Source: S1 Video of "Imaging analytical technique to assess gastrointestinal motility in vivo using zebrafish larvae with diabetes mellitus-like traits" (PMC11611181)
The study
The authors feed wild-type AB zebrafish larvae a standard diet or one of three diabetes-inducing regimes (excess food, high-fat egg yolk, or glucose immersion), then measure gut movements by kymography.

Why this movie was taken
It illustrates the analysis method. A 7-day-old larva, fasted, anaesthetised with MS-222 and mounted in agarose, is filmed in bright field with no fluorescent marker. Right: the larva, with red marks along a hand-defined centre-line of the gut segment, where grey intensity is sampled (40 points in the methods). Left: the kymograph, with distance along the line (µm, about 0-225) vertically and time horizontally. The gut region is not labelled; it is probably the anterior intestine, which the paper places under the swim bladder. The diet is not stated. Scale bar apparently 50 µm. The clock prints 0 to 1497 s, but the methods give 5 frames per second for 300 s, so the printed numbers may be frame counts.

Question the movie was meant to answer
What movements occur along this gut segment, and how do they appear in the kymograph?

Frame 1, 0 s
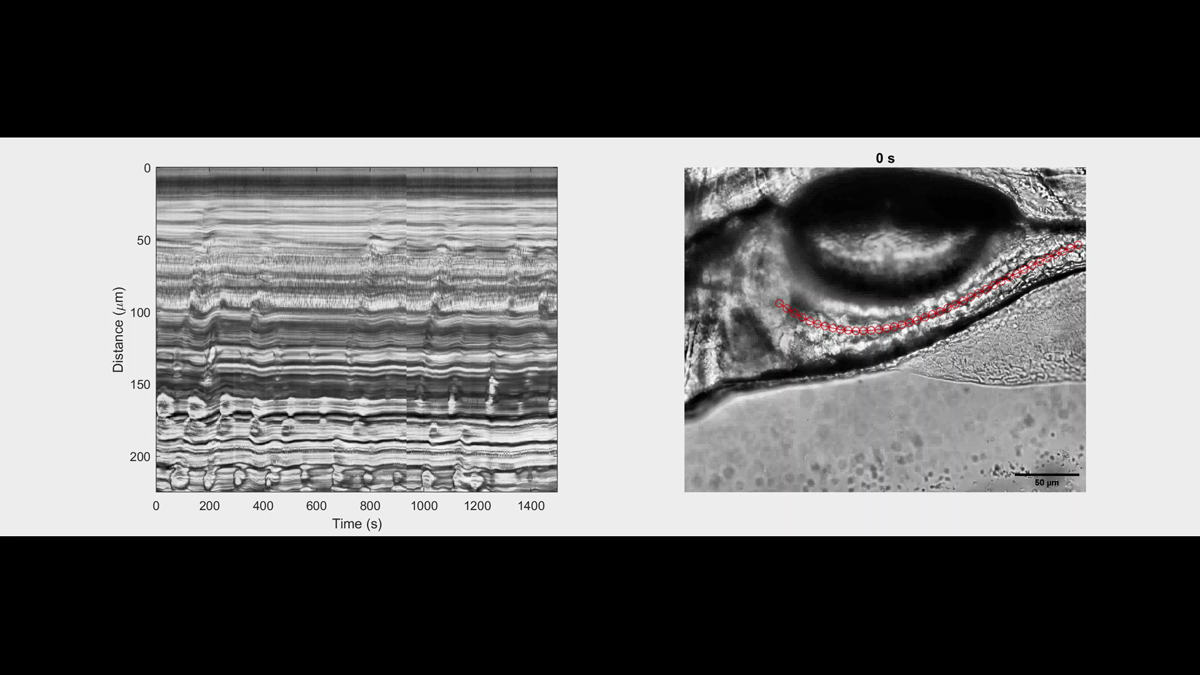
The gut of this 7-day-old larva is a thin epithelial tube wrapped in circular and longitudinal smooth muscle, running beneath the gas-filled swim bladder, which refracts light and so looks dark. From other work, enteric neurons coordinate contraction, and interstitial cells of Cajal probably pace a regular weak movement seen even in unfed larvae (PMC8821699). Distinct headward and tailward contraction waves are established at 4-7 days (PMC7859111). Fasting leaves little food to stretch the wall, so activity here should be largely spontaneous, although MS-222 may dampen it.

The sampled line follows the tube, probably the anterior intestine, with zero at the head end. With no label, wall folds and luminal contents supply the contrast, so the kymograph reports their displacement rather than muscle force.

A single frame cannot show movement, but the kymograph already summarises the whole recording. Most bands stay nearly horizontal, so much of the tissue keeps its position. Near 160-175 µm and beyond 200 µm, bands repeatedly bulge and close. Some deflections slant across the map, later at smaller distances, for example from about 185 to 165 µm near clock 105-125 and from about 105 to 50 µm near 1020-1090. That slant suggests waves running headward, which in the anterior intestine may mix food in place of a stomach (PMC7859111). Fine striping near 60-95 µm has no clear source. If the clock counts frames, 1,500 units equal about 300 s.

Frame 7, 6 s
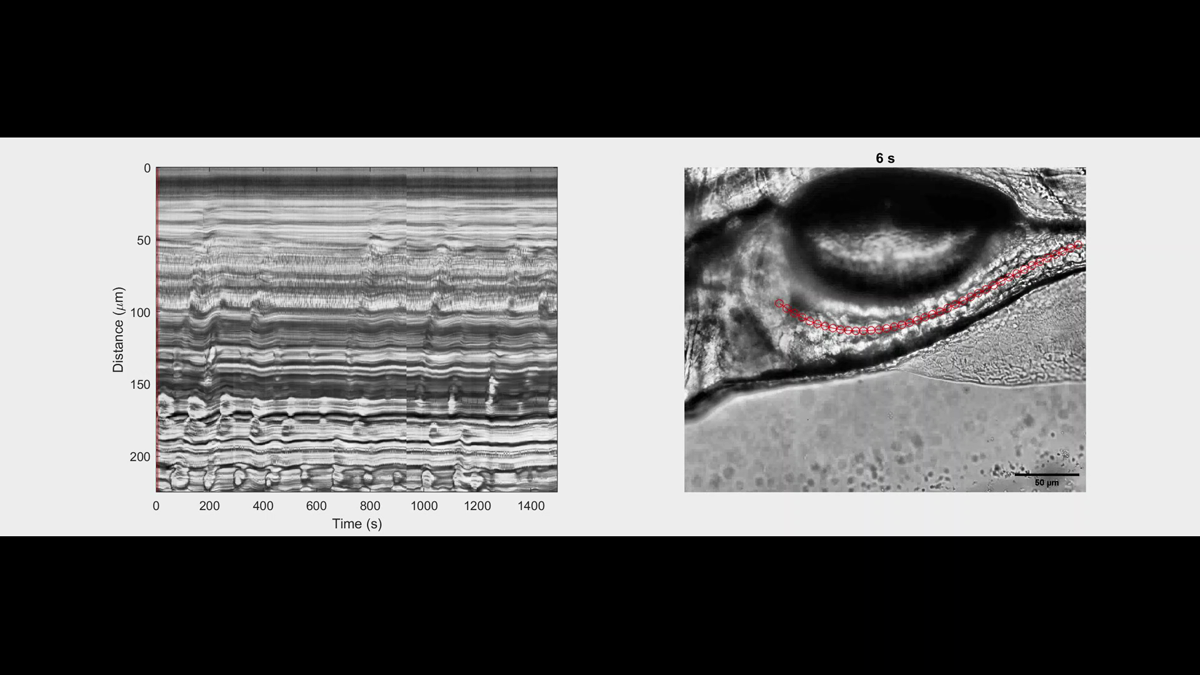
The gut begins a local contraction here, in the tailward half of the sampled segment. The walls at about 160-180 µm start to approach each other within these six clock units, by well under a micrometre at first, and the kymograph bulge at the same depth is just opening. The rest of the tube scarcely changes width, so only a short length of circular muscle is probably shortening.

If the clock counts frames, six units are about 1.2 s. Early kymograph bulges at this site recur roughly every 115-120 units, or 23-24 s, so this is only the start of one slow cycle. Slow calcium-driven contraction and relaxation of smooth muscle would give that pace, although neither calcium nor force is visible.

The tissue in front of the swim bladder also changes slightly, where a dark wedge shifts in shape and shading. The heart lies nearby in larvae, so its beat may be tugging on this tissue, but so few frames cannot establish a rhythm, and the gut wall does not visibly follow.

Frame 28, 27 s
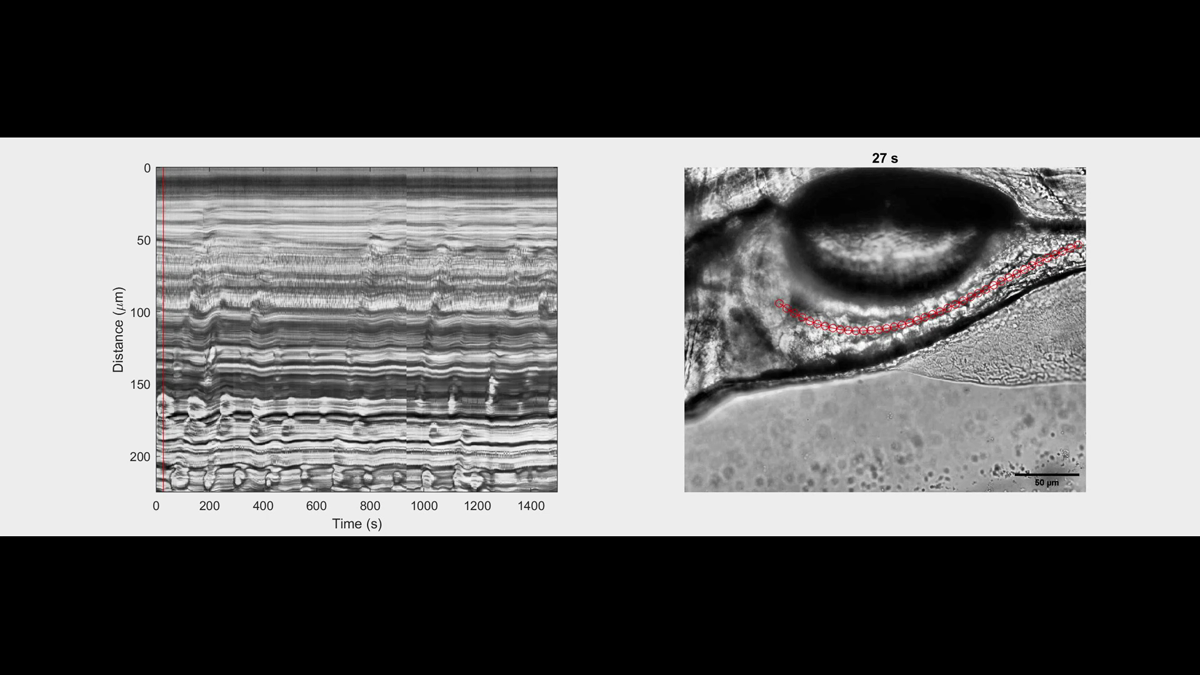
The gut carries its first local contraction headward. The walls approach each other fastest near 178 µm at about clock 6, near 170 µm at 12 and near 155 µm at 24, so the narrowed stretch moves along the tube while the tissue behind it still lies close to the line. The approach is only about 2 µm by the present time, which is why the ring is easy to miss by eye. The kymograph bulge at 160-175 µm, whose middle the cursor has reached, is how this narrowing appears on the sampled line: folds from either side of the tube are drawn across it.

Ordered narrowing of both walls fits circular smooth muscle recruited step by step, probably by a spreading electrical signal, better than luminal material drifting past or a fold slipping through focus, because neither would bring the two walls together in sequence. The folds near 190-205 µm slide tailward a little at the same time.

The tissue in front of the swim bladder varies in shading without a lasting shift, which would fit a nearby heartbeat.

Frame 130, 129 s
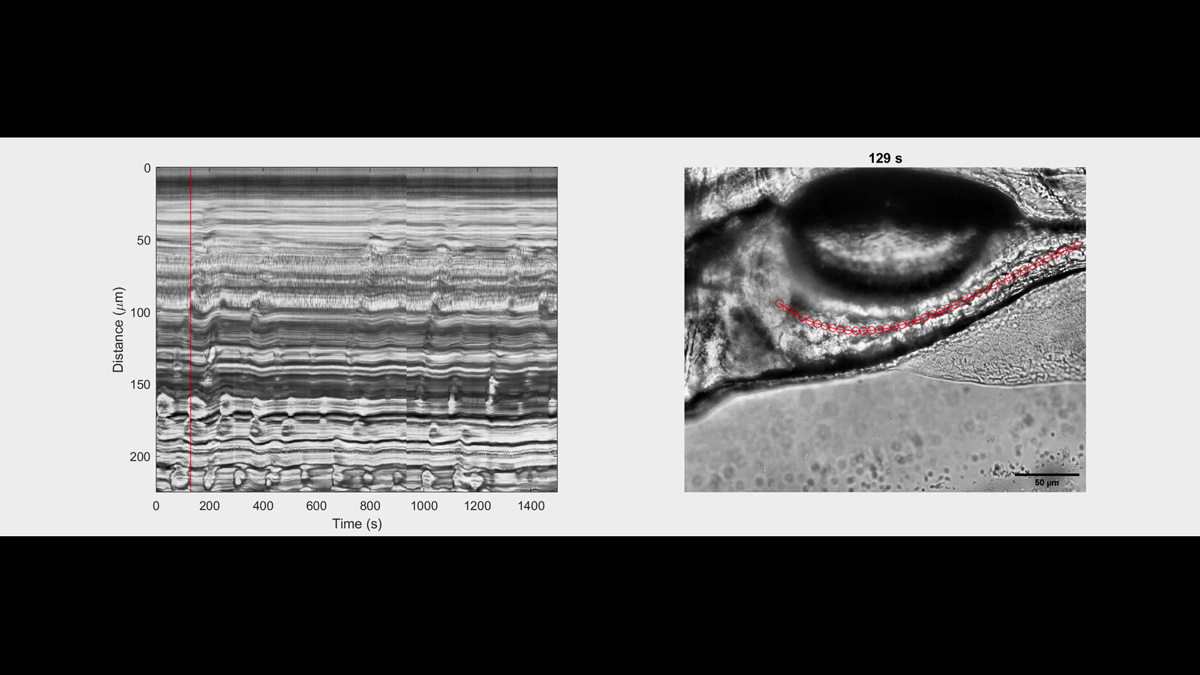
The gut propagates one contraction headward and starts another behind it. The first narrowing pauses beyond 150 µm, then reappears near 140 µm at about clock 66, near 110 µm at 102 and near 95 µm at 126. Meanwhile the wall narrows beyond 220 µm at about clock 54, near 195 µm at 84, near 178 µm at 108 and near 170 µm at 126. In the kymograph this second wave joins the opening beyond 200 µm (clock 55-120) to the one reopening at 160-175 µm through a slanted track at about 187-170 µm.

The site beyond 200 µm therefore leads and 160-175 µm follows by about 70 units, or 14 s if the clock counts frames. From other work, weak regular gut movements in larvae propagate like this and may be slow waves paced by interstitial cells of Cajal, though those were traced tailward in the distal intestine (PMC8821699).

As the cursor arrives, the folds at about 95-190 µm begin to slide tailward together, which adds an axial pull to the travelling narrowing.

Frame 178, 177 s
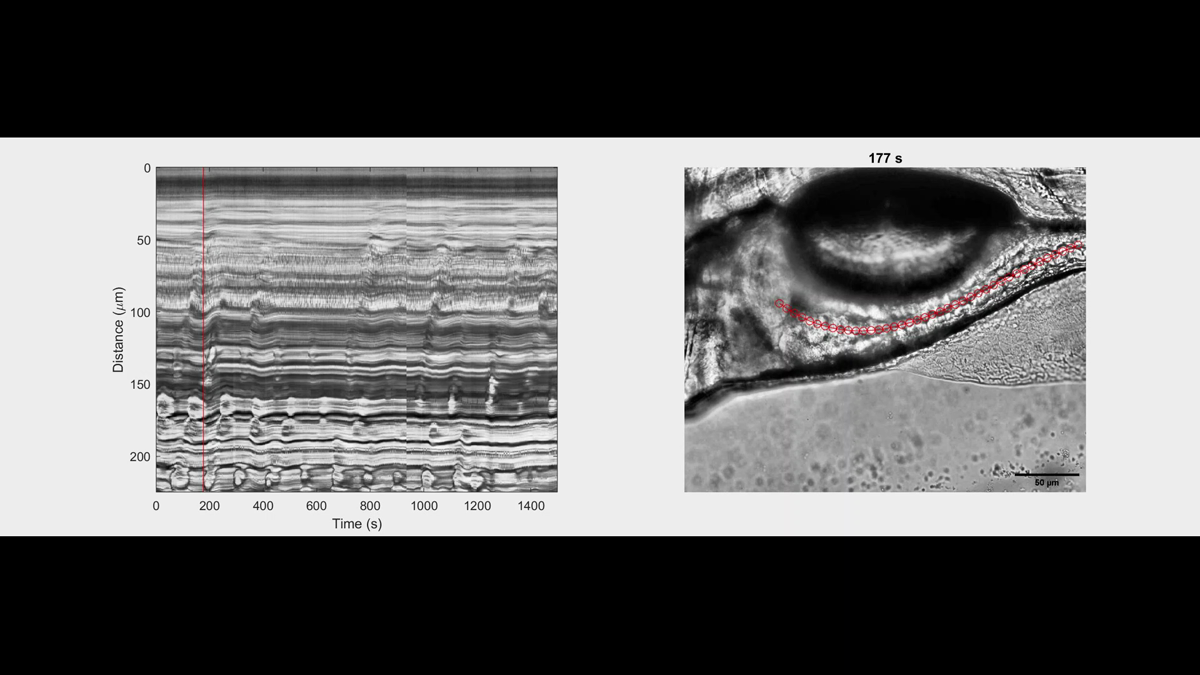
The gut shows its first strong ring of narrowing in the headward half. At about 85 µm the folds on the two sides close from roughly 12 µm apart to about 6 µm near clock 150, and the narrowing then moves to 80 µm by 144 and 64 µm by 168. Behind it, the second wave passes 160 µm at about 144 and 148 µm at 174. Two contractions thus occupy one short length of gut at once, separated by a relaxed stretch.

The folds at about 95-190 µm slide tailward by roughly 2-4 µm until about clock 160, while the wall just ahead of them is pinched. Longitudinal muscle on the tailward side, or the contracting ring pushing contents and wall back, could do this. The bladder wall and body outline stay in place, so the larva itself has not moved.

The kymograph at 85-100 µm records the ring as a bulge toward smaller distances, and at 160-175 µm as a bulge that closes after the wave has passed.

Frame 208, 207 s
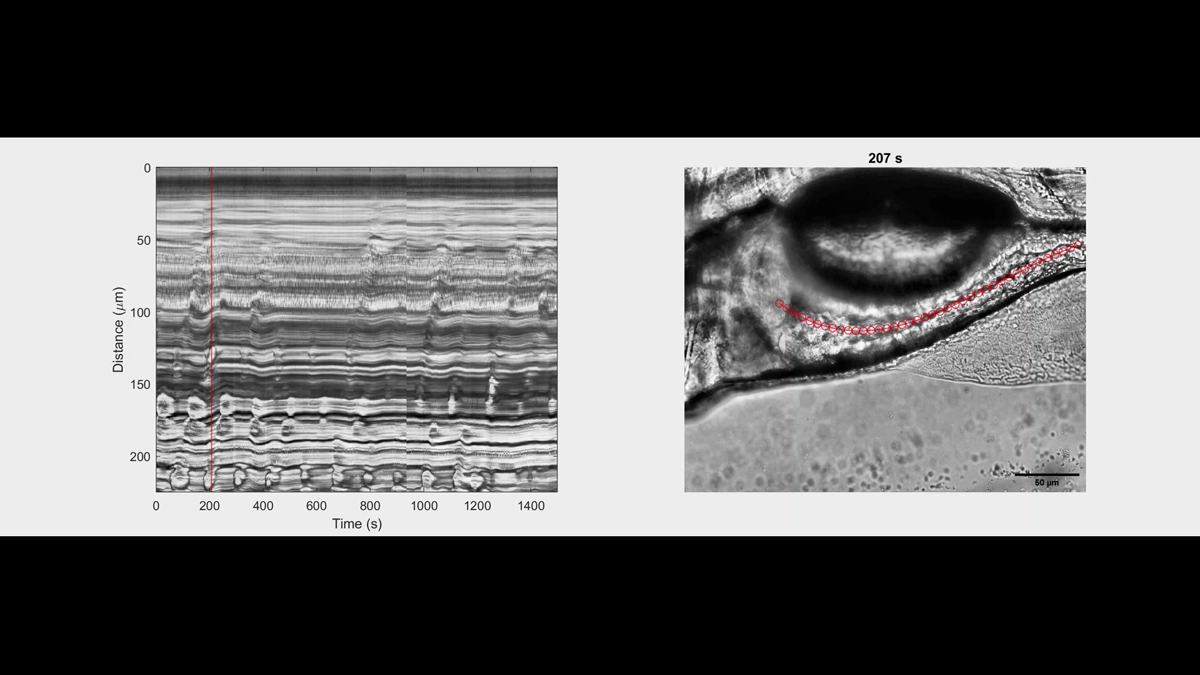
The gut springs back headward along its axis as its headward ring relaxes. From about clock 195 the folds between roughly 95 and 190 µm slide headward by about 2-6 µm, fastest near 100-120 µm at 205-215. This reverses the tailward slide that began near 115, so it is probably recoil or relaxation of the muscle that pulled the wall tailward, although active longitudinal shortening on the headward side could look the same. Drift of the larva is unlikely because the swim bladder and body outline hold still.

At the same time the folds at 70-90 µm part again, and the first contraction runs out near 40-50 µm at about clock 180-198. The second contraction passes 140 µm at 180 and 118 µm at 204, and a third begins beyond 220 µm at about 180. In the kymograph these overlap the axial return, which makes the stretch near 125-135 µm look so steep.

The wave that started at the tailward end has therefore been followed through most of the segment while a new one sets off behind it.

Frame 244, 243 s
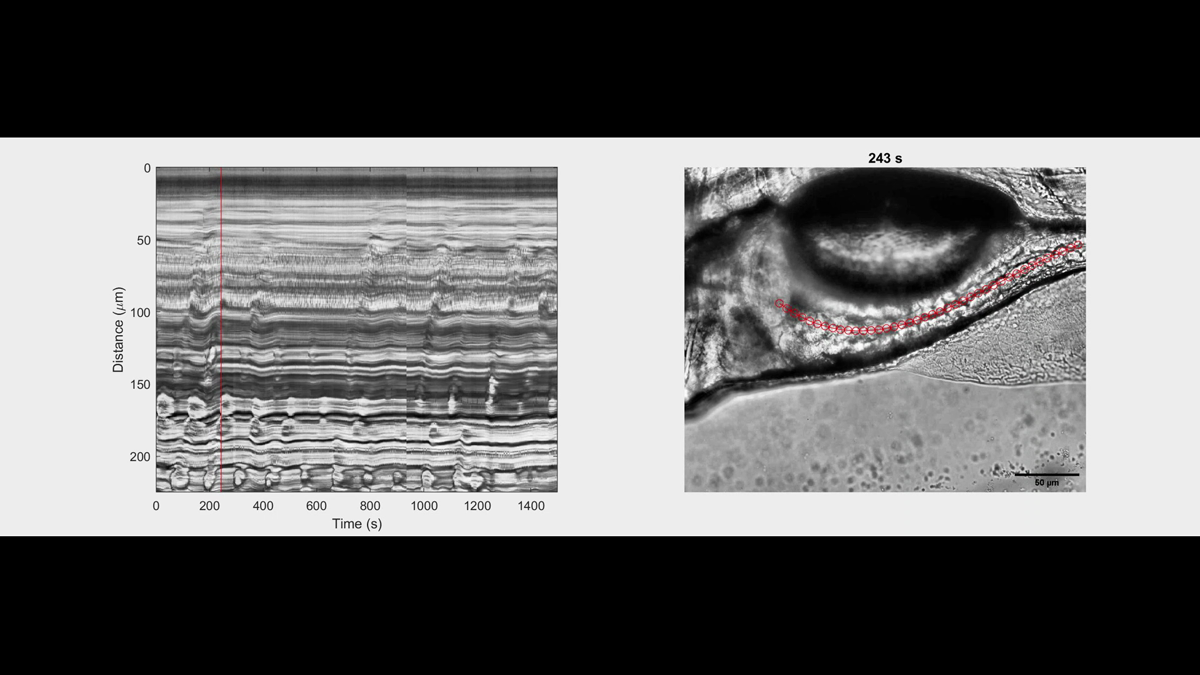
The gut finishes its axial recoil while two contractions continue headward. The headward slide stops by about clock 225-230, and the folds end close to where they lay before the tailward slide began, within a micrometre or two. This suggests elastic recoil or balanced relaxation rather than a lasting new position.

The second contraction passes 102 µm at about clock 228 and reaches 95 µm as the cursor arrives, though it is weaker here than the first one was. The third passes 185 µm at 216 and 170 µm at 240, and the kymograph bulge at 160-175 µm reopens with it. That site has now narrowed at about clock 12, 126 and 240, so intervals of roughly 114 units (about 23 s if the clock counts frames) persist through the large axial movement. A local pacemaker, perhaps interstitial cells of Cajal, could keep this beat, but pacing is not visible here.

The site beyond 200 µm closes meanwhile, as expected after a wave that began there has moved on.

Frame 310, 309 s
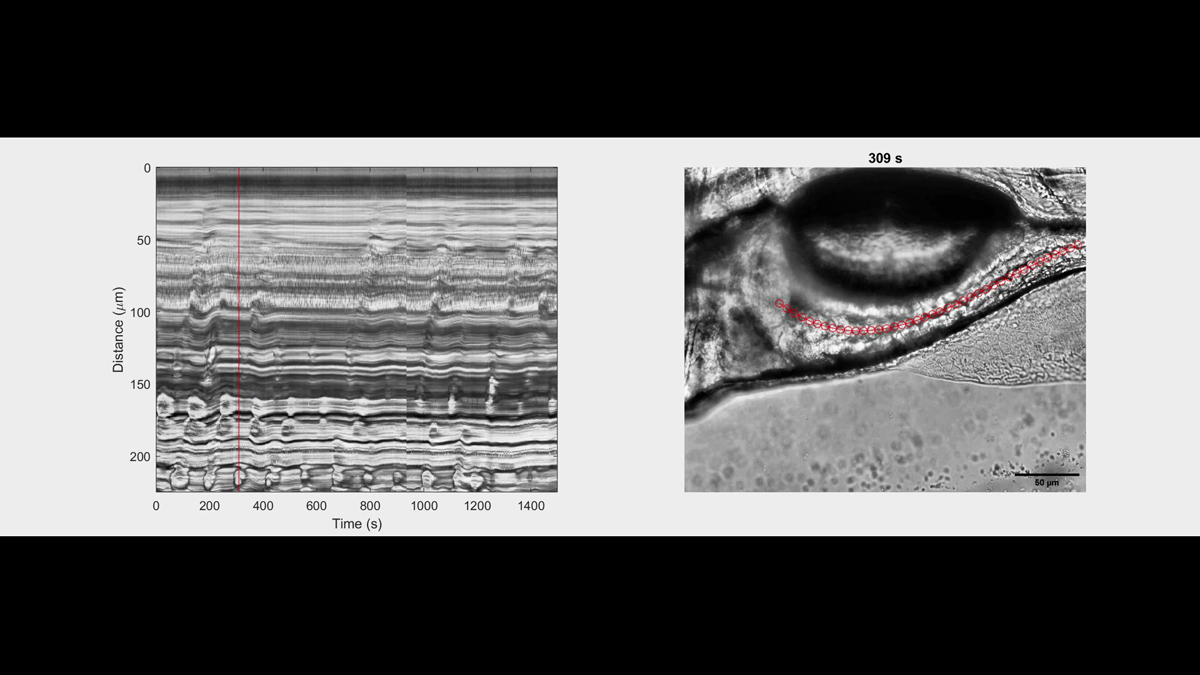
The gut lets one contraction die out and sends off another. The second wave gives only a brief narrowing at 80-95 µm near clock 240-255 and fades near 72 µm, well short of where the first one ended. The third passes 155 µm at about 258 as the kymograph bulge at 160-175 µm closes, and a fourth begins beyond 220 µm at about 288, where the kymograph site is open as the cursor arrives.

The tailward end has now started a contraction at about clock 54, 180 and 288, at a mean interval near 117 units, or about 23 s if the clock counts frames. That is 2.6 per minute, not far from the 1.7 ± 0.5 per minute reported for weak regular movements at this age (PMC8821699), whereas taking the clock as seconds would give only 0.5 per minute.

The bands at 90-135 µm stay nearly level, so the large axial slide does not accompany this weak second wave. How far a contraction reaches may therefore depend on how strongly the muscle shortens, not on the timing of its start.

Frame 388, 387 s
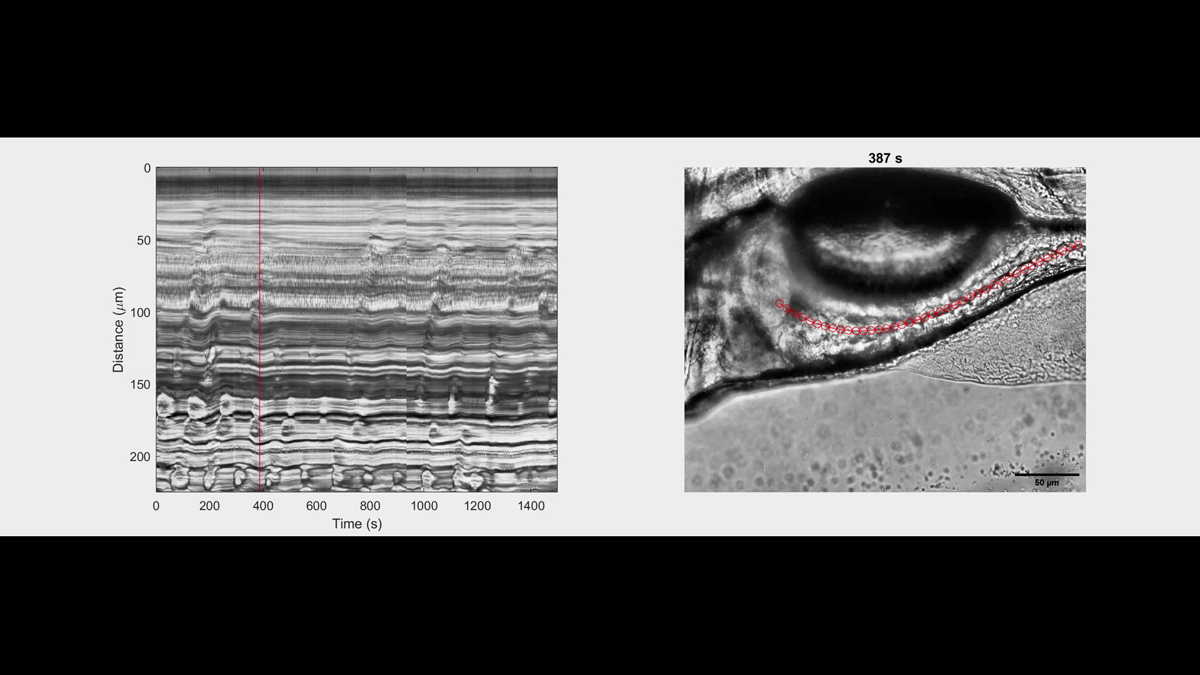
The gut drives its third contraction into the headward half and slides tailward again as it does so. The narrowing passes 135 µm at about clock 318, 110 µm at 348, 95 µm at 366 and 80 µm at 384. With 55 µm covered in about 66 units, it travels near 0.8 µm per unit, or about 4 µm/s if the clock counts frames. The kymograph shows this ring at 85-100 µm as a bulge toward smaller distances.

From about 355 to 390 the folds between roughly 100 and 200 µm shift tailward by 2-3 µm almost together, as they did when the first strong ring reached the headward half. The repeat links the tailward slide to a strong headward contraction, through longitudinal muscle or by mechanical pull, rather than to whole-body drift.

Farther tailward, a narrow disturbance at about 160-187 µm near 350-400 marks the fourth wave, but its narrowing is weak and overlaps the axial slide, so its course is less certain. The earlier bulge beyond 200 µm, where that wave began, closes by about 330.

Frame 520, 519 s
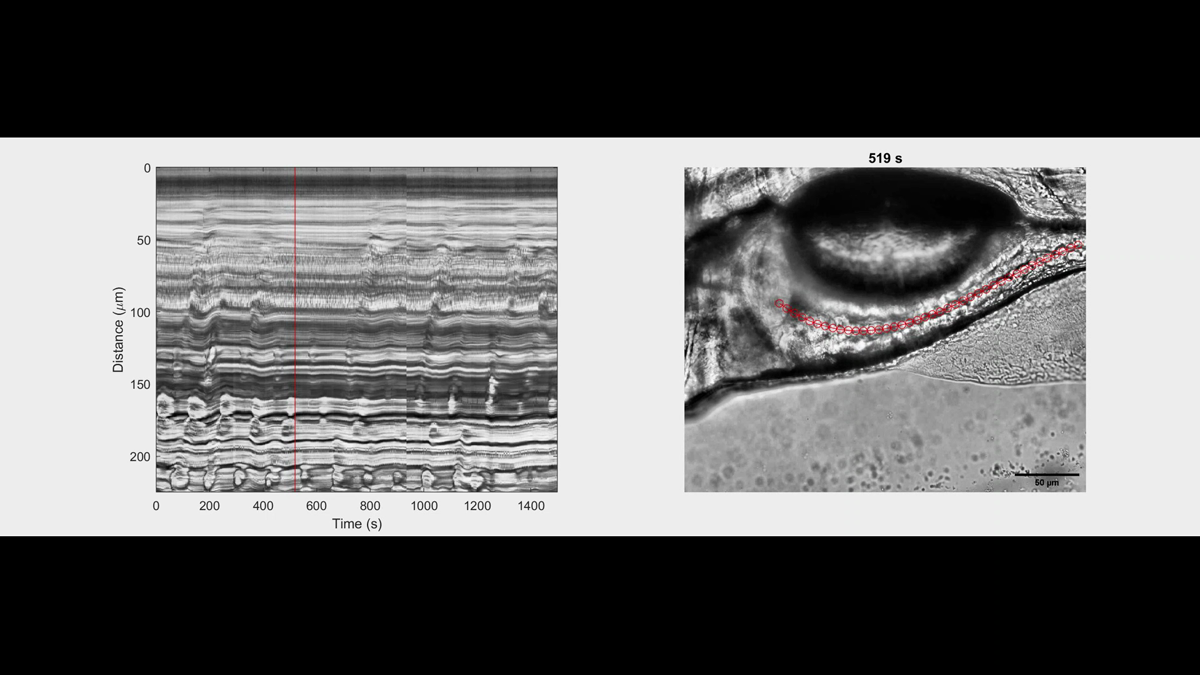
The gut completes its third contraction and loses its fourth part way along. The third reaches 64 µm at about clock 402 and 56 µm at 408, and the axially displaced folds slide back headward by about 440. The fourth narrows the wall clearly near 135-140 µm at 444, is barely detectable near 110 µm at 474, and does not pinch the wall at 80-95 µm. The kymograph there stays nearly level, so the muscle farther headward probably did not shorten enough to see.

Behind it, a fifth contraction starts beyond 220 µm at about 408, passes 200 µm at 426, 185 µm at 468 and 170 µm at 480, and leaves the small bulge at about 170-190 µm near 470-515. The starts at the tailward end keep their interval of roughly 120 units. The beat therefore persists while the strength and reach of each contraction vary, perhaps because little content stretches the wall in a fasted larva.

Ahead of the gut, the dark wedge changes shading back and forth, consistent with a nearby heartbeat but sampled too sparsely to time.

